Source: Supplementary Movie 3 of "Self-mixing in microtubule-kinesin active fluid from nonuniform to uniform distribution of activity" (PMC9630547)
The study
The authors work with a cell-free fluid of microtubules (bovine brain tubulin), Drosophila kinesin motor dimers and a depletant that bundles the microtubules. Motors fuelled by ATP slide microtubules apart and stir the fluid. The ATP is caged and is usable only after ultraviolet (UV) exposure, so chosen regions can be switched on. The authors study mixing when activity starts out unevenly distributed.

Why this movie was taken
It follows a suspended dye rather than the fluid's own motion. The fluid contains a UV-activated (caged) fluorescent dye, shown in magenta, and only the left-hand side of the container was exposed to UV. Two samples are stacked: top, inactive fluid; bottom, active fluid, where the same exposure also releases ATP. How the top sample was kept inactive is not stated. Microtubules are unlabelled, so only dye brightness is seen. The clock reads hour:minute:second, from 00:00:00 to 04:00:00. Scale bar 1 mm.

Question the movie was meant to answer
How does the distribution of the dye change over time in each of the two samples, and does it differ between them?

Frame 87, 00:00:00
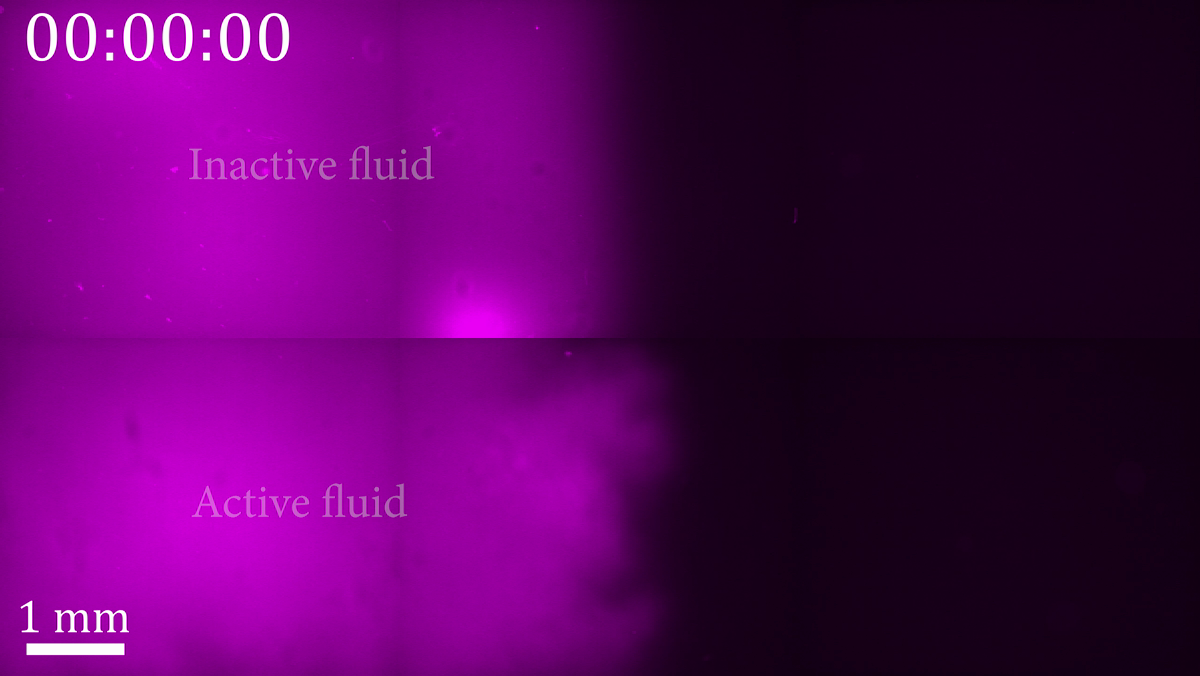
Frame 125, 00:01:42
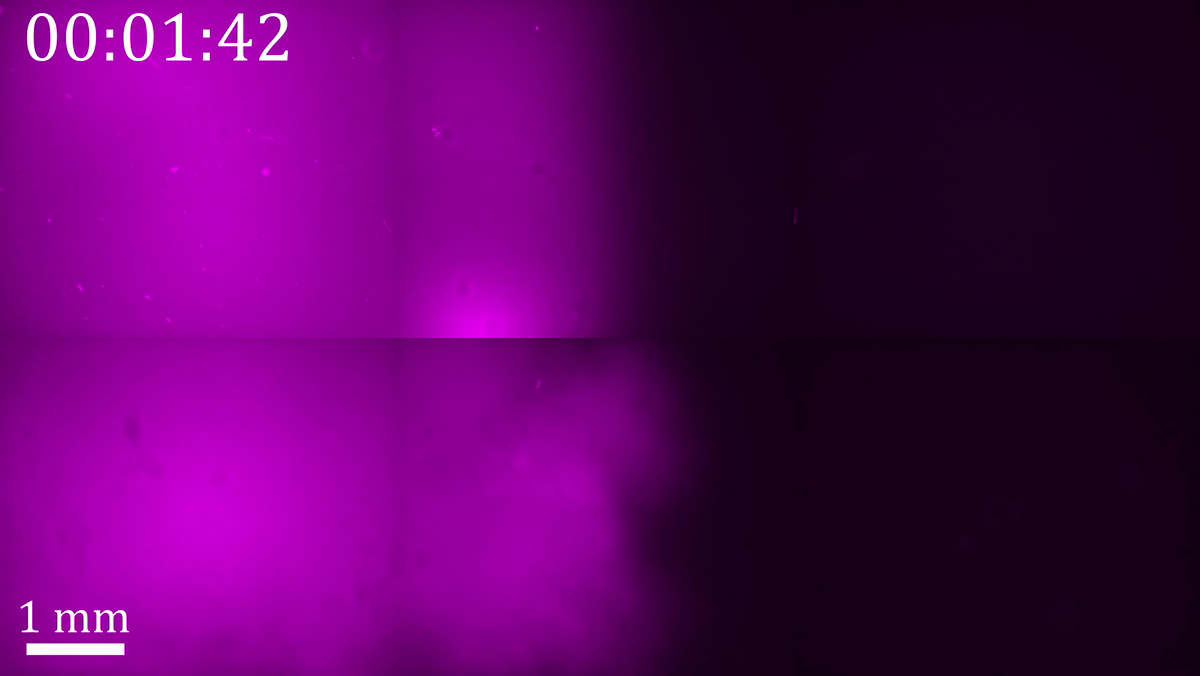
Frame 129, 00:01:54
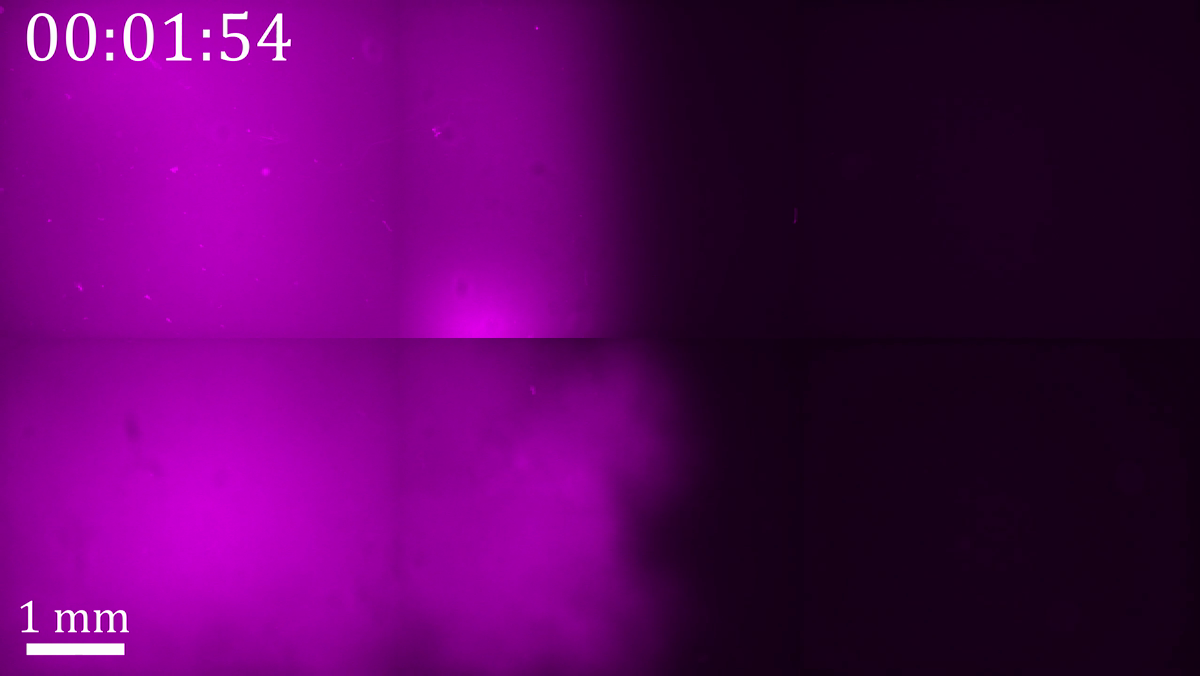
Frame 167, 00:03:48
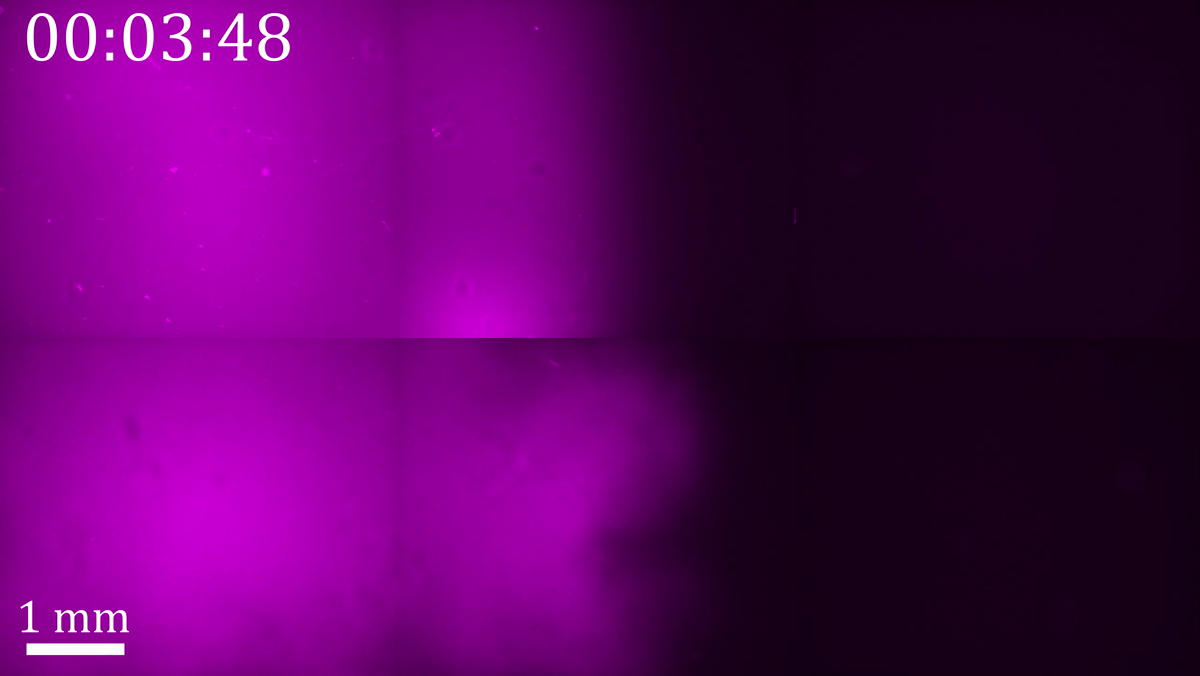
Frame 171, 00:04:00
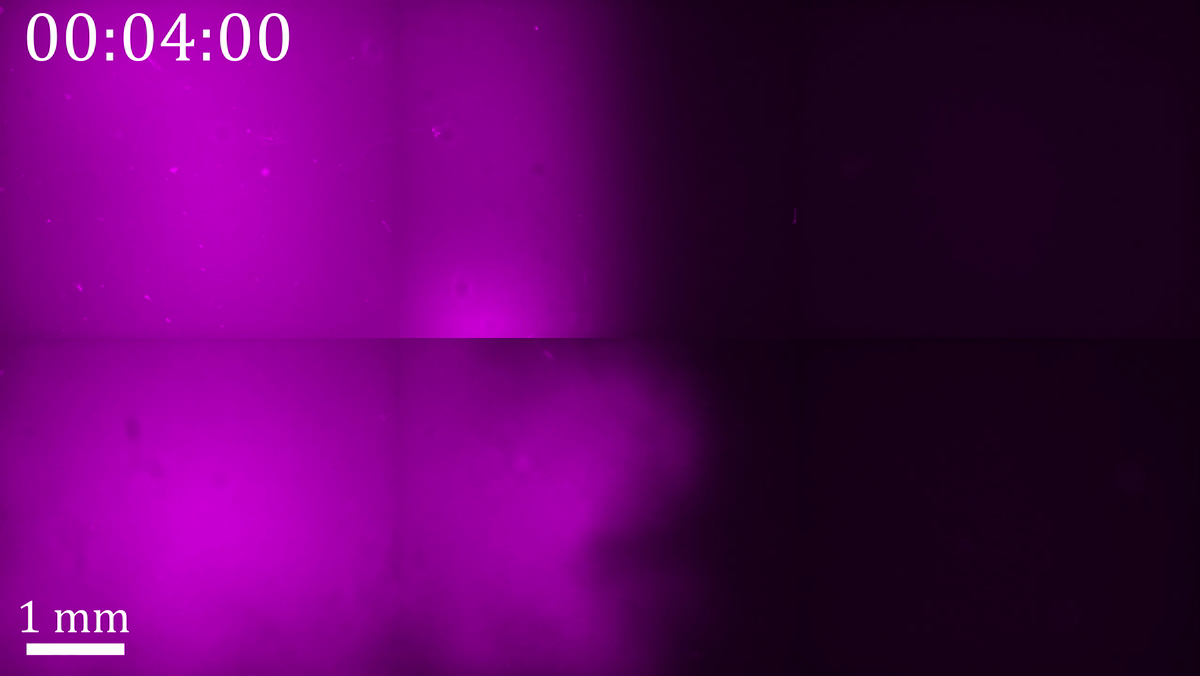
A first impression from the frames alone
The active dye reservoir stays bright through the rapid imaging, then dims deep inside once imaging becomes sparse. Seen: the active exposed half, far from the boundary, is nearly as bright at 00:14:18 as at the start. It is dimmer by 00:21:00–00:27:00 and strongly dimmed by 00:48:00–01:15:00. The clock steps imply roughly 140 images in the first 14 min and only about 20 in the next hour, so the loss follows elapsed time rather than number of exposures. This argues against ordinary per-exposure photobleaching, as does the inactive half staying bright. Inference: dye-poor liquid reaches the deep reservoir after a delay of about 15–20 min, probably partly from outside the view. The gain beyond the boundary looks too small to balance the loss, and the roughly threefold enhanced spreading estimated in the notes would reach about 2 mm in that time, not the 4 mm or so to the middle of the first tile. Dye binding to microtubules or a changed exposure setting are alternatives.

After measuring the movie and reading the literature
Stirred dye fades steadily, edges before centre
In the one stirred sample filmed, the dye-filled side on average fades from about the second minute with no late onset, its two ends first and its middle 10-15 minutes later, which suggests (but does not prove) that dye-poor liquid lies just outside the camera's left edge as well as beyond the visible boundary.

The reader noticed that the stirred, dye-filled side stays bright through the rapid part of the movie and then dims. In the one active sample shown, the dimming is real: the first tile falls to 0.53 of its starting value in four hours, against about 0.93 in the one inactive sample. It follows clock time, not the number of images. At 15:00 imaging goes from every 6 s to every 3 min; the loss per movie frame jumps thirtyfold, while the loss per minute is 0.54% before and 0.55% after. Per-exposure bleaching is therefore not the main cause.

The same curve removes the delay for the reservoir as a whole. Loss is fastest at 2-5 min (0.80% per minute) and the tile is 9-10% down by 14.5 min. The impression of a late onset is mostly playback speed. The reader was nearly right about the tile centre, which loses its first 5% only at 15-18 min, against 3.5 min at the left edge and 4.4 min at the right, at an irregular rate.

Edge-first loss asks where the dye goes. A dark band grows from the left border in both samples, in six of six row bands at 27 min; camera-edge shading, checked across the next seam, changes by only 1-8%. Dye in view falls 28% in the active sample. In the stated geometry, spread across the visible boundary alone should nearly conserve it. A diffusion model with a full reservoir fits badly (rms 0.11); dye-poor liquid within about 1 mm left of the view fits better (0.045), and a small added decay better still (0.038). So the reader's idea of dye-poor liquid from outside the view is favoured, by inference, acting from the first minutes.

Several measurements go against it. Supplementary Fig. 9b draws exposed fluid on that side. The inactive fit needs a diffusion coefficient two to three times the paper's, an earlier inactive fit gave no support, and that edge partly recovers by 4 h. The inactive total rises 22% and Movie 5's mean dye rises 32%, so brightness is not strictly conserved anywhere. A slow true loss or lamp drift remains possible. Why the end would be dye-poor is untested; Supplementary Fig. 10 shows the UV beam but no exposure profile.

Fig. 5a already shows the reservoir fading and Fig. 5b a smooth fall from time zero. I found no mention of left-side depletion, but the imaging Methods were unreadable. Imaging the whole cell would settle it. Overall: ordinary active dispersal, a largely illusory delay, and a technical caution about one unseen boundary in one experiment.

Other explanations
1) Whole-reservoir onset after 15-20 min (first reader): rejected for the tile mean, though the tile centre does lag. About 0.05. 
2) Per-exposure bleaching: loss per image changes about 30-fold while loss per minute is continuous, and the inactive tile mean does not fall in the rapid phase. About 0.03. 
3) Time-based loss throughout the active sample (dye binding, chemistry, continuous light, lamp or scaling drift): cannot alone give the edge-first pattern (rms 0.063 against 0.045), and Movie 5 shows none over 13 min, but that control is short, its rise shows that its brightness is not strictly conserved, and every best fit keeps a small decay. About 0.22 as main cause. 
4) Spread only across the visible boundary in a closed cell: near-symmetric geometry should keep the in-view total; observed -28%. About 0.05. 
5) Change of camera-edge shading: seam control shows 1-5%, up to 8% in one band, against 10-22% edge loss at 27 min. About 0.05 as main cause.

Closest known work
PMC9630547 (opened, source): same movie; dye spreads faster in active fluid. Left as new: only the per-minute loss curve, its edge-first order and the suggestion of an unseen dye-poor left end. PMC3415426 (opened, passages only): bleaching during image capture biases transport estimates and should be modelled; same concern about separating loss from transport, different system, and here bleaching is not the main cause. PMC3393724 (abstract only): half-bleached cilium, fluorescein diffusion fitted by 1D simulation with bleaching; similar method, no active flow. PMC11383436 (abstract only): motor-driven diffusion-like motion of microtubules in a bleached grid; network, not dye.

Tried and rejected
Delay by rate per minute and per frame (none for tile mean; centre lags). Bleaching by image count (rejected). Closed cell with full reservoir (poor fit). Uniform decay alone (poorer fit, wrong spatial order). Camera-edge shading by seam comparison at three dark offsets (minor). Movie 5 mean dye as loss control (no fall, but rises by 32%, from display compression, further uncaging or other causes not separated). Detrending of left-edge fluctuations to order 5 (edge excess survives). First inactive whole-profile fit (no support), after which only the left edge was refitted, a choice made after seeing the data. Seven literature searches (six on active-fluid mixing, one on bleaching and diffusion) found nothing closer than the source.

